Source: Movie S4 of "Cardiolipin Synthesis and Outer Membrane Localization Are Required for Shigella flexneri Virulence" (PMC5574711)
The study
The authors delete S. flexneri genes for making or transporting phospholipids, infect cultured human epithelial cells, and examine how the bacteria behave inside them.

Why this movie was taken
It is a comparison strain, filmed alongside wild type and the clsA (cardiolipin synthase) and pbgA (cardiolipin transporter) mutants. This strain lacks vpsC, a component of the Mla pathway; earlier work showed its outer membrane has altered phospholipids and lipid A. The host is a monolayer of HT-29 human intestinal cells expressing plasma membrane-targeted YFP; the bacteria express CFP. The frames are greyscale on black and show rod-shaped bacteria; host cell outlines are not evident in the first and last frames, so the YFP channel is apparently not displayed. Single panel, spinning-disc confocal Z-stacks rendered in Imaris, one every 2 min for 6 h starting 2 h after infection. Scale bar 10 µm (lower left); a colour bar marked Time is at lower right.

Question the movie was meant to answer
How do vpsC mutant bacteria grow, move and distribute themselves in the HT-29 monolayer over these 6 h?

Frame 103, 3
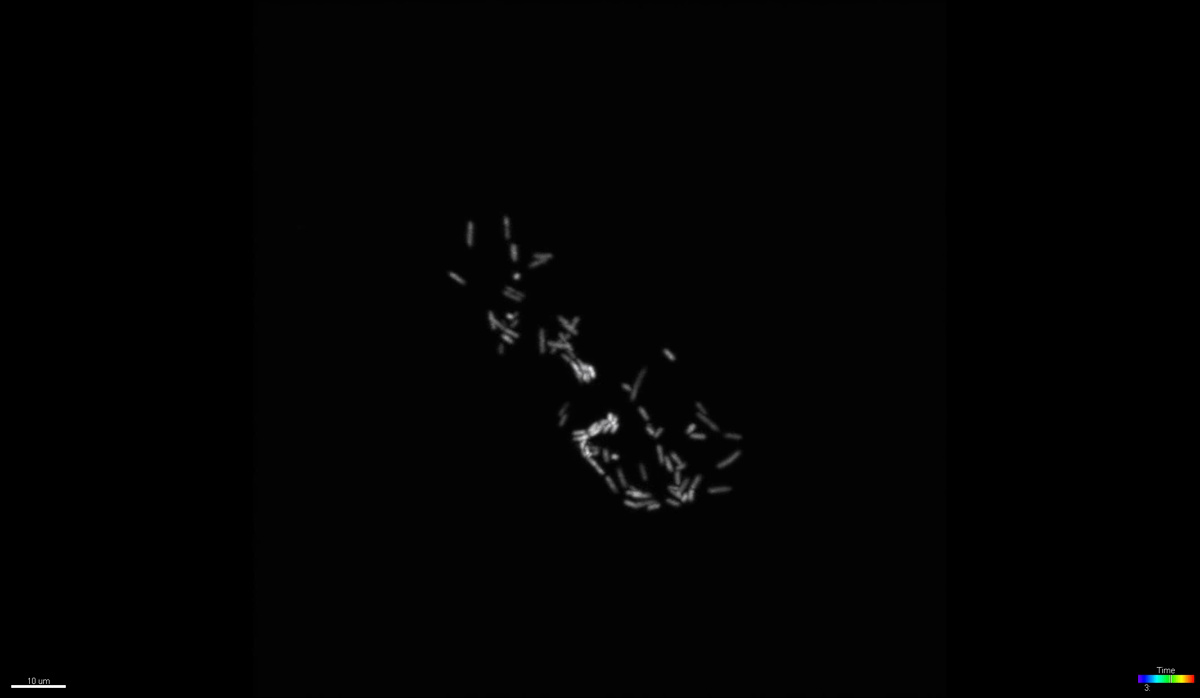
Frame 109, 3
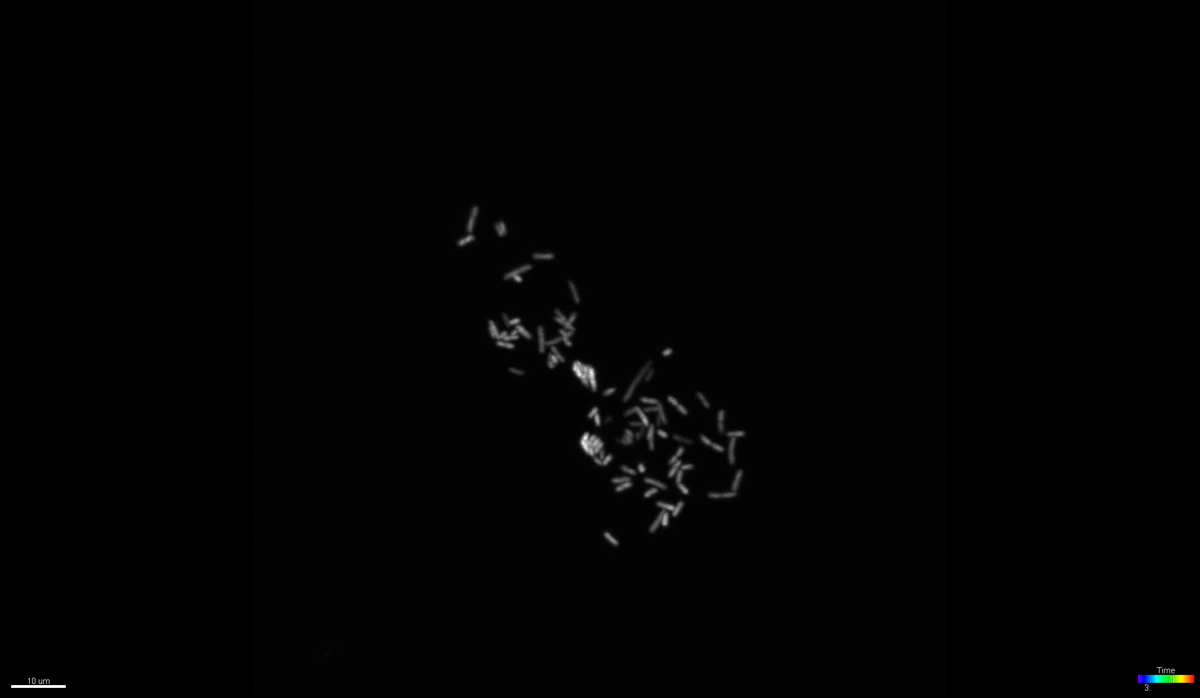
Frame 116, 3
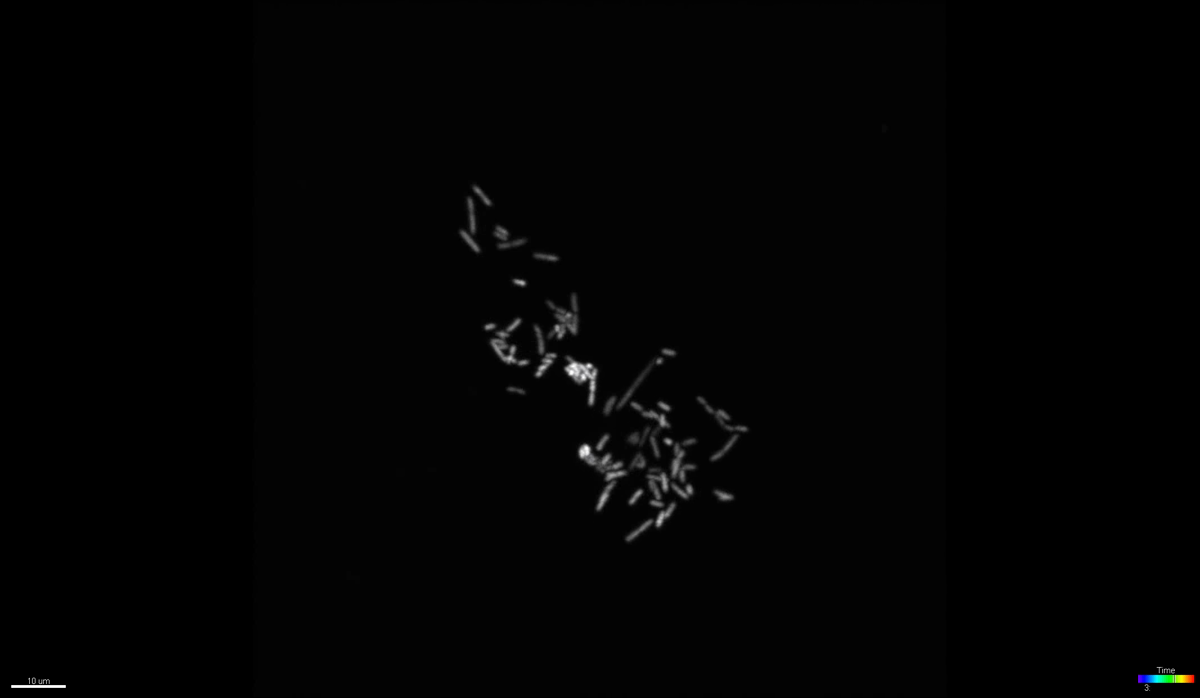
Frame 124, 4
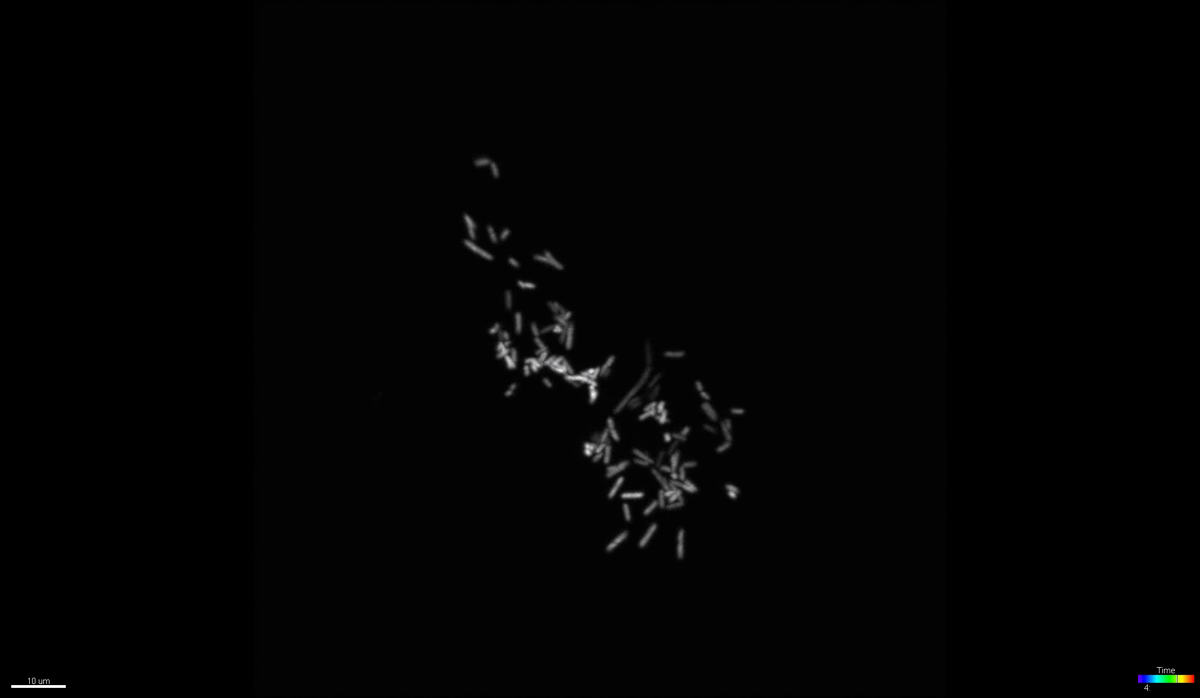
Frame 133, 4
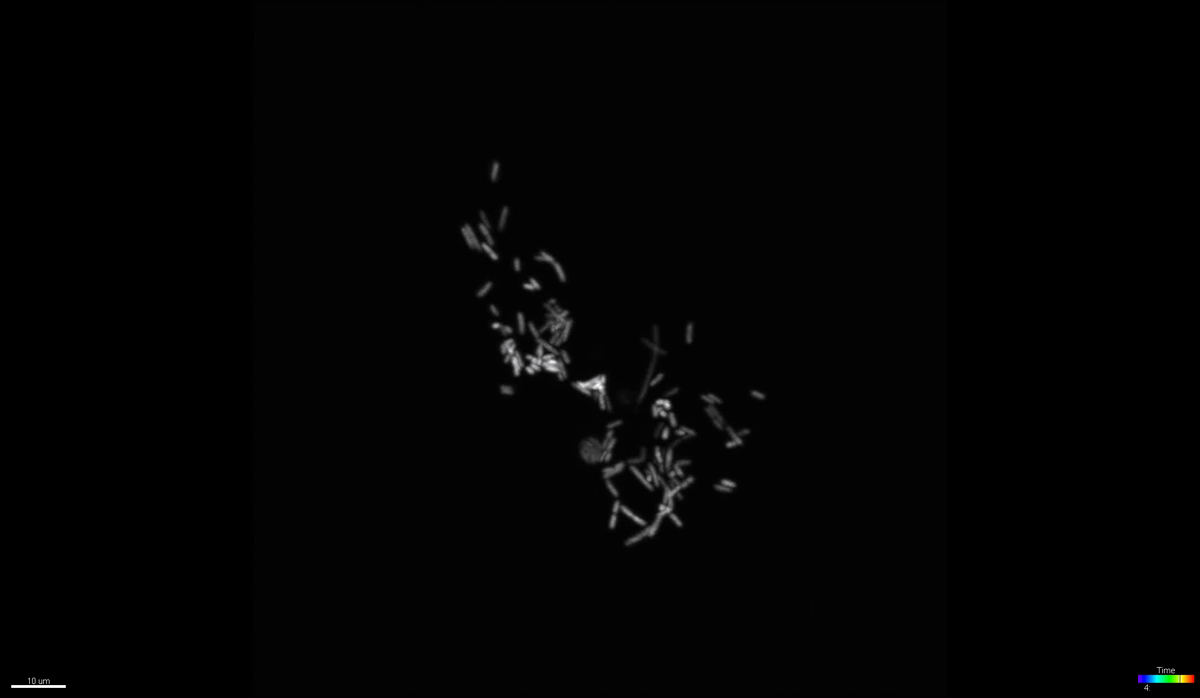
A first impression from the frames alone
One dim lineage keeps elongating while its neighbours divide at normal length. Seen: a dim rod of about 6.5 µm roughly doubled over some 40 min without a visible gap. It then bent, apparently shed an outer piece, and from about frame 164 presented a smooth arm of about 14-15 µm that swung as one piece. Nearby rods kept dividing at 2-6 µm. Inference: septation was delayed or failed in one lineage while elongation continued. A disturbed envelope could favour this, but one lineage does not link it to VpsC. Overlapping end-to-end rods remain possible. The companion wild-type movie showed only shorter rods late, and filaments are common in clsA.

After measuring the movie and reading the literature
One mutant bacterium outgrows neighbours before dividing late
In the one vpsC-mutant Shigella focus filmed, one dim bacterium grew about fourfold, to about 13 µm, before a first division mark appeared near one end, while most neighbours stayed at 3-7 µm.

The limits first: this is 1 lineage in 1 vpsC focus, in a rendered projection with no membrane or DNA label. Replicates, complementation and the 3D stack are not available, so the cause is untested.

Within that, the early part of the observation holds. A dim rod can be followed from about frame 86, when it is 3.2 µm long, a normal cell. It reaches 6.6 µm at frame 104 and 13.3 µm at frame 121, doubling about every 33 min, though a jump at frames 98-100 suggests some tilt. Most neighbours stay at 3-7 µm.

In frames 118-121 its profile has no local dip deeper than 0.82. In the four frames measured from 122 to 126 a single dip appears and deepens to 0.57, about 4 µm from the outer end, and the rod hinges there. The same measure finds deep repeated gaps along pbgA chains, so it can tell joined cells from one cell. Before 118 I rely on the images and a cruder measure. Delayed septation followed by one unequal division is the best reading (about 80%).

The remainder lengthens from 11.7 to 19.5 µm by frame 142. Its outer 5 µm then hinges and folds back, probably a second end cut, and the rest grows from 15.1 to 19.6 µm by frame 152. The full septum test was not run along this stretch, so I give 55% to its being one undivided cell.

The late 'smooth arm' is where the first reader went too far. It is about 14 µm long and bends as one curve, but 7 of 11 frames tested have a dip below 0.8, and at frame 172 it is as deep as the true septum. The dip moves from 5.6 to 10.9 µm from the tip between frames 150 and 172, as a septum behind a growing outer cell would, although the edge of the bundle could also explain it. A sister rod of about 8 µm also merges there.

Controls: clsA has many long rods. The one wild-type focus has none near 13 µm, but does have a smooth dim rod of 7-8 µm. No link to VpsC follows.

The paper says vpsC 'replicated normally' and reports filaments for clsA only. The nearest known result is uropathogenic E. coli, whose filaments mostly divide near their ends (PMC9233674). What is left as new is one live example in an Mla mutant inside a host monolayer. Counting filaments in replicate wild-type, vpsC and complemented foci would decide whether it matters.

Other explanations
1. A chain of divided cells held end to end, before frame 122 (about 10%). For: it later hinges at 124. Against: no local dip below 0.8 in frames 118-121, unlike the pbgA chains.
2. The late arm (150-176) is septated or two cells, or two overlapping rods (about 65%). For: dips in 7 of 11 frames whose distance from the tip grows steadily; two rods merge in the bundle. Against: dips are shallower than in pbgA chains, could be the bundle edge, and the arm bends smoothly.
3. A tilted rod coming into plane as the whole effect (about 5%). For: dimming and the jump at 98-100. Against: steady fourfold growth.
4. Cause: specific effect of VpsC loss (about 12%). For: nothing comparable in the one wild-type focus. Against: 1 lineage, other cells divide at usual length, wild type reaches 7-8 µm.
5. Cause: occasional filamentation in the host cytosol whatever the genotype (about 60%). Untested; the one wild-type focus shows no rod near 13 µm, which counts mildly against it.

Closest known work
Nearest, opened: PMC9233674 (passages): uropathogenic E. coli filaments from infected bladder cells mostly divide near the ends, releasing a smaller pinched-off cell while the filament grows. Same off-centre division; differs in species, in being after release, and on agarose. 
PMC5574711 (passages): clsA filaments in the same HT-29 assay; same appearance, different gene, far more frequent. 
PMC6299245 (passages): Shigella filaments made with cephalexin or SulA in HeLa cells; induced. 
PMC13732209 (passages): septin binding restricts Shigella elongation; no spontaneous filament in the passages read. 
PMC8816909 and PMC11237625: search openings only, not opened. 
What is left as new: one example, followed live, of a late off-centre division inside the host monolayer in a vpsC (Mla) mutant. Searches of titles and abstracts found no such report.

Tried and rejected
Late single-filament claim: first read as shallow dips at inconsistent positions; on re-checking a check by distance from the tip they drift in order, so that claim is withdrawn. Automated length survey: joins touching rods; wild-type hits of 9-13 µm were mostly pairs, chains or overlaps on viewing; used only for typical lengths and the clsA control. First crops clipped the thread. Interior minimum/median is biased by the brightness gradient. Thresholded-area doubling (82 min vpsC, 65 min wild type) depends on overlap and display and is not used as a growth comparison. A 30 µm path through the late bundle was not accepted because two rods overlap.

